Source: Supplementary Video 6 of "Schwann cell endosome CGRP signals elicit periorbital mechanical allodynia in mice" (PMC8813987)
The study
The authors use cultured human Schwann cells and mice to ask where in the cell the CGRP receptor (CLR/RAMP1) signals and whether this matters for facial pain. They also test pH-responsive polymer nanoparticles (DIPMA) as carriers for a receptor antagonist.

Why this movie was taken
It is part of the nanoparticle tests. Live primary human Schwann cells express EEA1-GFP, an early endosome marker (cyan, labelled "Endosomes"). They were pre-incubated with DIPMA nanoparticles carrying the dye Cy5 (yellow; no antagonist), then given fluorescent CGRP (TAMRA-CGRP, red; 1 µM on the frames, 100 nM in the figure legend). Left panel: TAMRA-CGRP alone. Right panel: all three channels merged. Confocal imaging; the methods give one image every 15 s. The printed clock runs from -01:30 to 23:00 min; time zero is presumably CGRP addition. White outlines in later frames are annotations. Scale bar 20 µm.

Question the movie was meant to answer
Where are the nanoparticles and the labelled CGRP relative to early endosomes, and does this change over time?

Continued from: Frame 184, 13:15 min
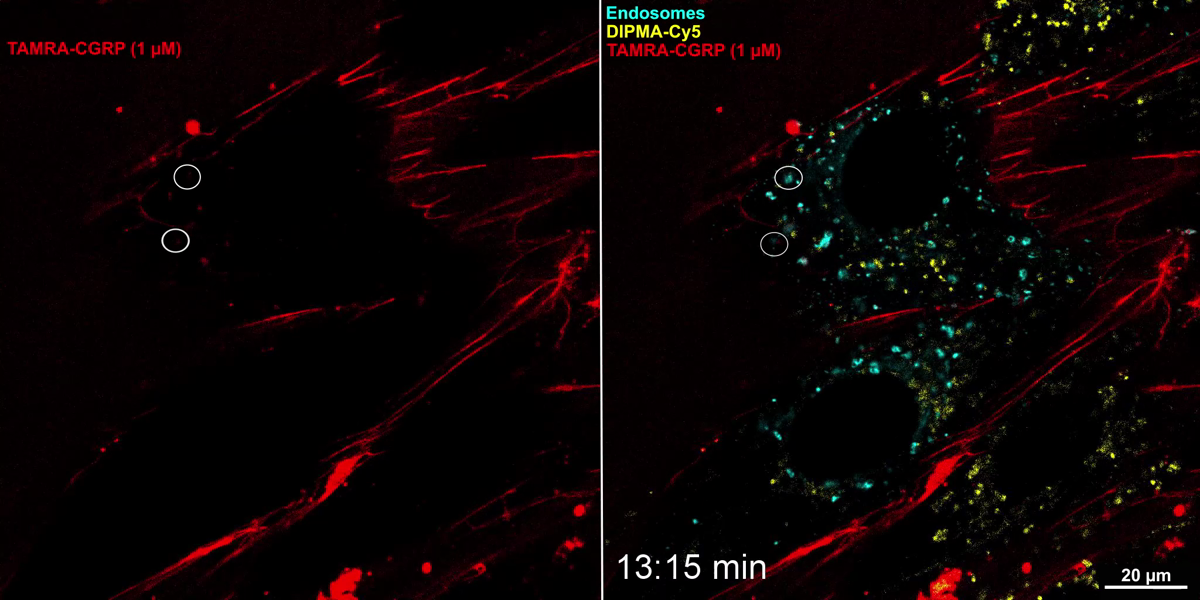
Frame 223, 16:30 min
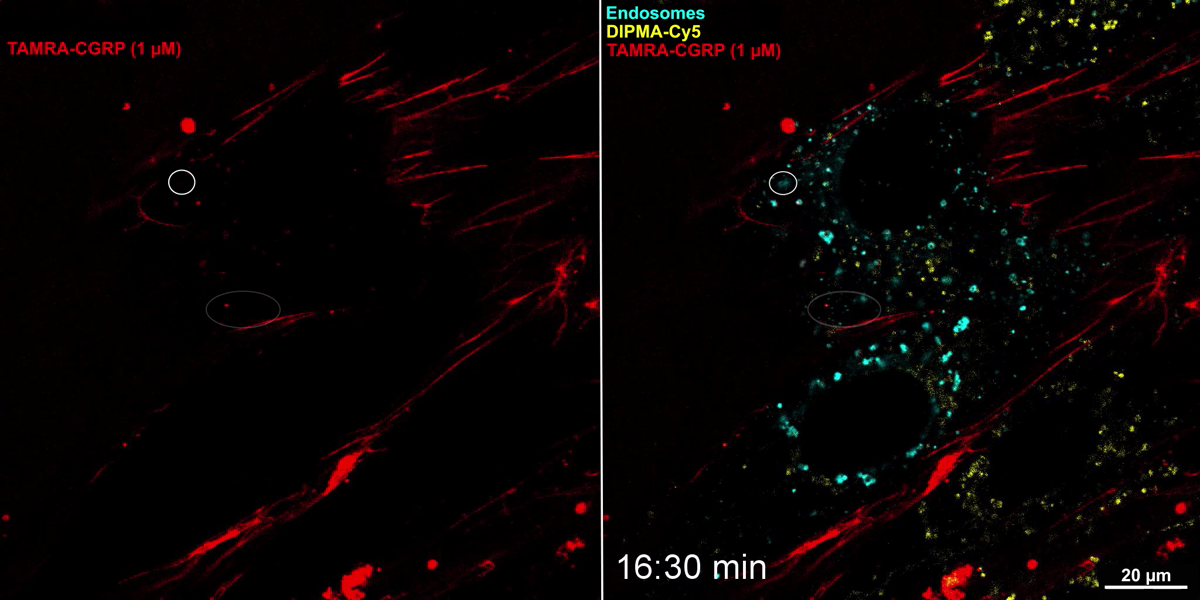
With the medium at its darkest, the upper Schwann cell holds a scattered internal peptide pool that was already there at 13:15. About a quarter of its EEA1 endosomes carry TAMRA-CGRP through this interval, with no rise, and the unmarked endosome near the thin margin keeps its punctum. So there is no sign that surface-bound peptide is adding to the pool yet. The spot in the upper outline strengthens around 15:00, then fades with its EEA1 signal, probably by leaving the section.

Around 16:00 the authors outline a new site near the cell's lower border, but its bright speck has been visible there since about 12:00. It has almost no EEA1 signal and hardly moves, so it could be a carrier vesicle, a later compartment or peptide at the nearby membrane. The earlier lower punctum does not return.

The lower cell's EEA1 endosomes gather into fewer, brighter clumps around and above its nucleus, mostly from 14:15, probably by tethering and perhaps fusion. These clumps show no convincing peptide, so clustering need not reflect CGRP cargo. DIPMA-Cy5 keeps dimming in most areas, as bleaching would, and carriers still lie mostly apart from both EEA1 and peptide. Borders and strands retain bound peptide.

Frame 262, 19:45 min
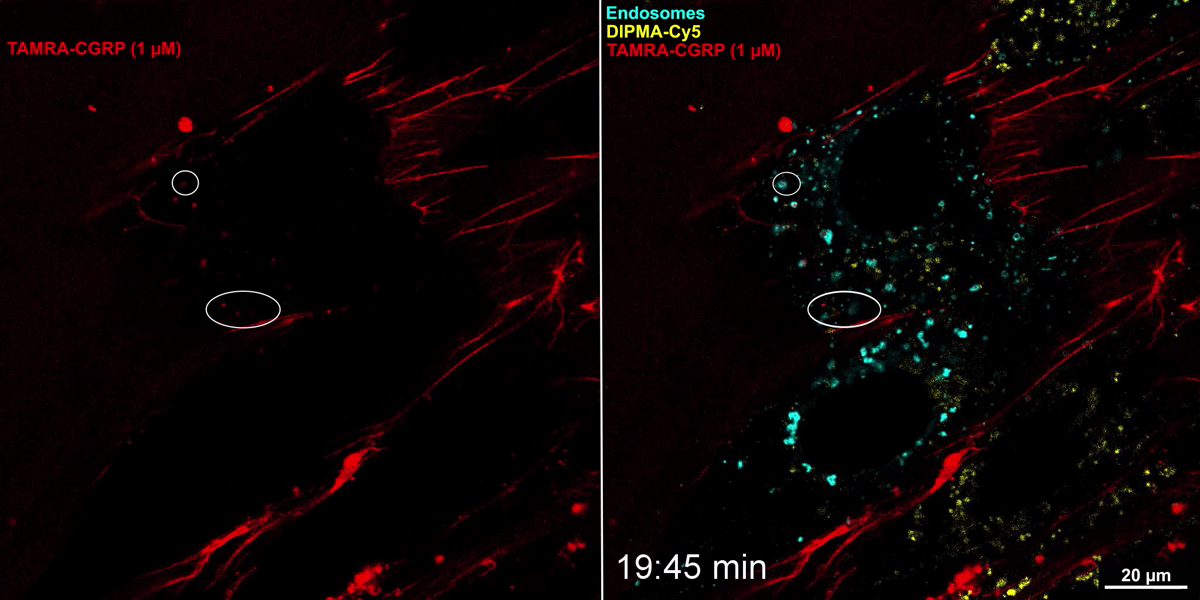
The upper Schwann cell is holding its internal peptide pool rather than visibly building it up: the share of EEA1 endosomes with TAMRA-CGRP stays near a quarter. In the upper outline, peptide returns from about 18:00 and lies with an EEA1 endosome that becomes more compact and distinct, well above the dark cytoplasm by 19:30. Because both signals come back together, the endosome may have moved back into the section. In the lower outline, the bright speck stays almost fixed for three minutes while EEA1 endosomes change around it. Without EEA1 signal or shared movement, it may be a tethered vesicle or peptide at the nearby membrane.

The medium is slowly regaining a faint peptide signal, still only about a twentieth of its first level, while cells exclude it. Companion movies without carriers show a similar return, so incomplete washing or slow mixing is likelier than release by these cells.

The lower cell's EEA1 clumps keep regrouping: those above its nucleus break into smaller units by about 18:30, then join into larger ones by 19:45, while those beside it pack together. The clusters are therefore partly reversible, favouring tethering over complete fusion. They still lack clear peptide, and DIPMA carriers remain mostly separate.

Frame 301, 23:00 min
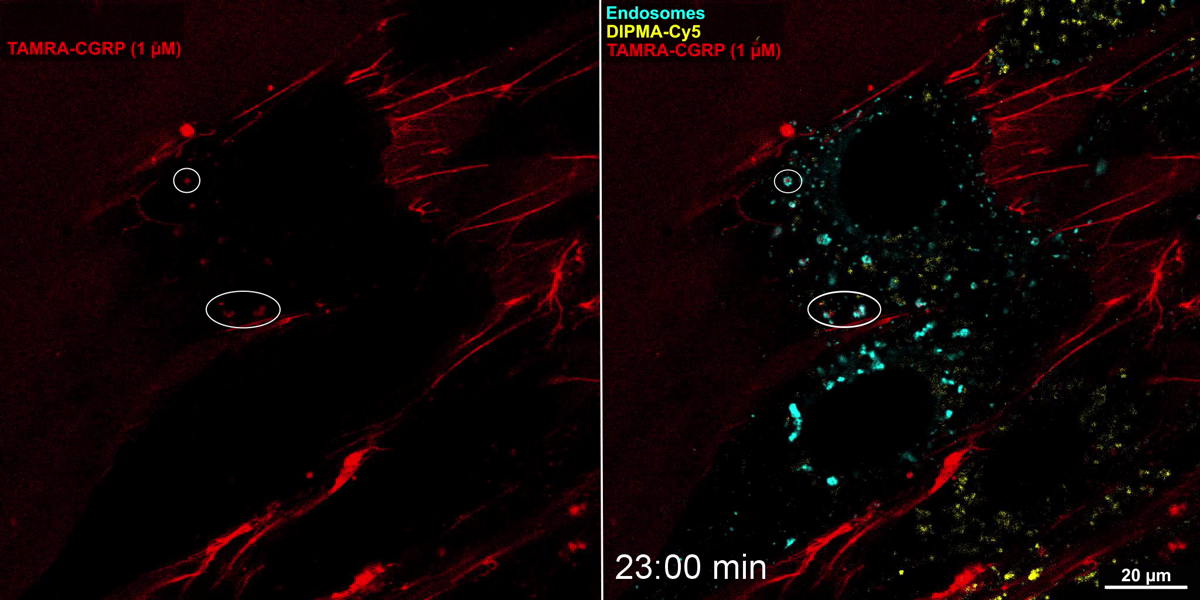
The upper Schwann cell now shows peptide in more of its early endosomes, about 35–40% by the end against roughly a quarter before. In the upper outline, TAMRA-CGRP strengthens mostly after 22:00 and by 23:00 sits inside a small EEA1 ring, as expected for cargo in an endosome lumen, though near the resolution limit. In the lower outline, an EEA1 cluster appears by about 20:30 with peptide already in it, so a loaded endosome probably moved into the section, while the EEA1-poor speck stays nearby. The unmarked endosome near the margin has held peptide since about 06:00. Continued uptake, fusion with peptide-carrying vesicles or a focus change could each explain the modest gain. Medium signal rises too, but the lower cell meets the same medium and its large EEA1 clumps stay free of convincing peptide, so passive filling is a weak explanation.

The lower cell's clumps keep reshaping and joining. A few DIPMA carriers lie close to peptide in the lower outline, but most remain separate from EEA1. A floating body carrying peptide and Cy5, probably debris, settles on the upper cell's margin after 22:15. The movie thus supports peptide entry into some early endosomes and carrier proximity, without showing widespread co-residence, receptor signalling or carrier disassembly.

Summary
Schwann cells take up CGRP, in other work by rapid, arrestin-dependent endocytosis of CLR/RAMP1 [PMC9001978]. At baseline (-01:30 to 00:00), mobile EEA1 endosomes and preloaded DIPMA carriers already shared the cytoplasm as mostly separate puncta. TAMRA-CGRP filled the medium by 00:15, while cell interiors excluded it. Borders and fibre-like processes stayed bright, suggesting surface association. From about 06:00, the upper EEA1-GFP cell showed peptide in peripheral early endosomes, reaching about a quarter of them by 10:00 and a third by 13:15. One punctum moved with its endosome; another, in an unmarked endosome, lasted from 06:00 to 23:00. This cell's opposite margin retracted, fastest from 08:30 to 10:15, leaving peptide-lined strands. Free peptide fell sharply between 12:00 and 13:15, probably through a wash, while borders, strands and endosomes kept theirs. The pool then held steady, rising modestly after 20:45. The lower cell's endosomes clumped without convincing peptide. DIPMA-Cy5 dimmed in all cells in parallel, mostly by bleaching, and stayed mostly apart from EEA1.

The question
The movie answers this partly. TAMRA-CGRP begins outside the cells (00:30) and later joins a minority of early endosomes in the upper cell. The strongest evidence is shared movement (06:45 to 11:45), peptide inside EEA1 rings (08:30 to 09:45 and 23:00) and puncta that survive loss of the medium signal (12:30 to 13:15). DIPMA carriers are intracellular before peptide arrives. Some touch EEA1 endosomes or lie near peptide (06:45, 23:00), but up to about 08:30 they meet EEA1 no more often than chance in the upper cell, and afterwards they are too dim to judge well. Proximity is therefore shown, but a shared lumen is not. Companion movies show peptide in Rab5a endosomes without carriers, and almost none with PitStop2, Dyngo4a or sucrose, which supports clathrin- and dynamin-dependent entry. Receptor dependence, receptor signalling and carrier disassembly are not tested here.

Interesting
1. The lower cell's early endosomes gather into large clumps beside and above its nucleus (14:15 to 23:00) without convincing peptide. This may reflect EEA1-GFP overexpression, carrier load or imaging stress rather than CGRP. The clumping is clear; its cause is not. Endogenous EEA1 labelling, with vehicle, carrier-free and low-light controls, would separate these.

2. Borders and strands keep TAMRA-CGRP after the medium darkens (13:15), yet the endosomal pool does not grow until after 20:45, and then only modestly. Surface peptide could be a slow reservoir, but the delay and the partly returning medium signal make this a guess. Excess unlabelled CGRP, a CLR/RAMP1 antagonist or RAMP1 loss would test specific binding; a surface acid wash at about 14:00 would test the reservoir.

3. The upper cell's margin facing its neighbours retracts by 10:15 while its other edge holds. Local actomyosin contraction or weakened adhesion is likely, but a CGRP effect is unknown. Vehicle controls, adhesion markers and ROCK inhibition would test this.

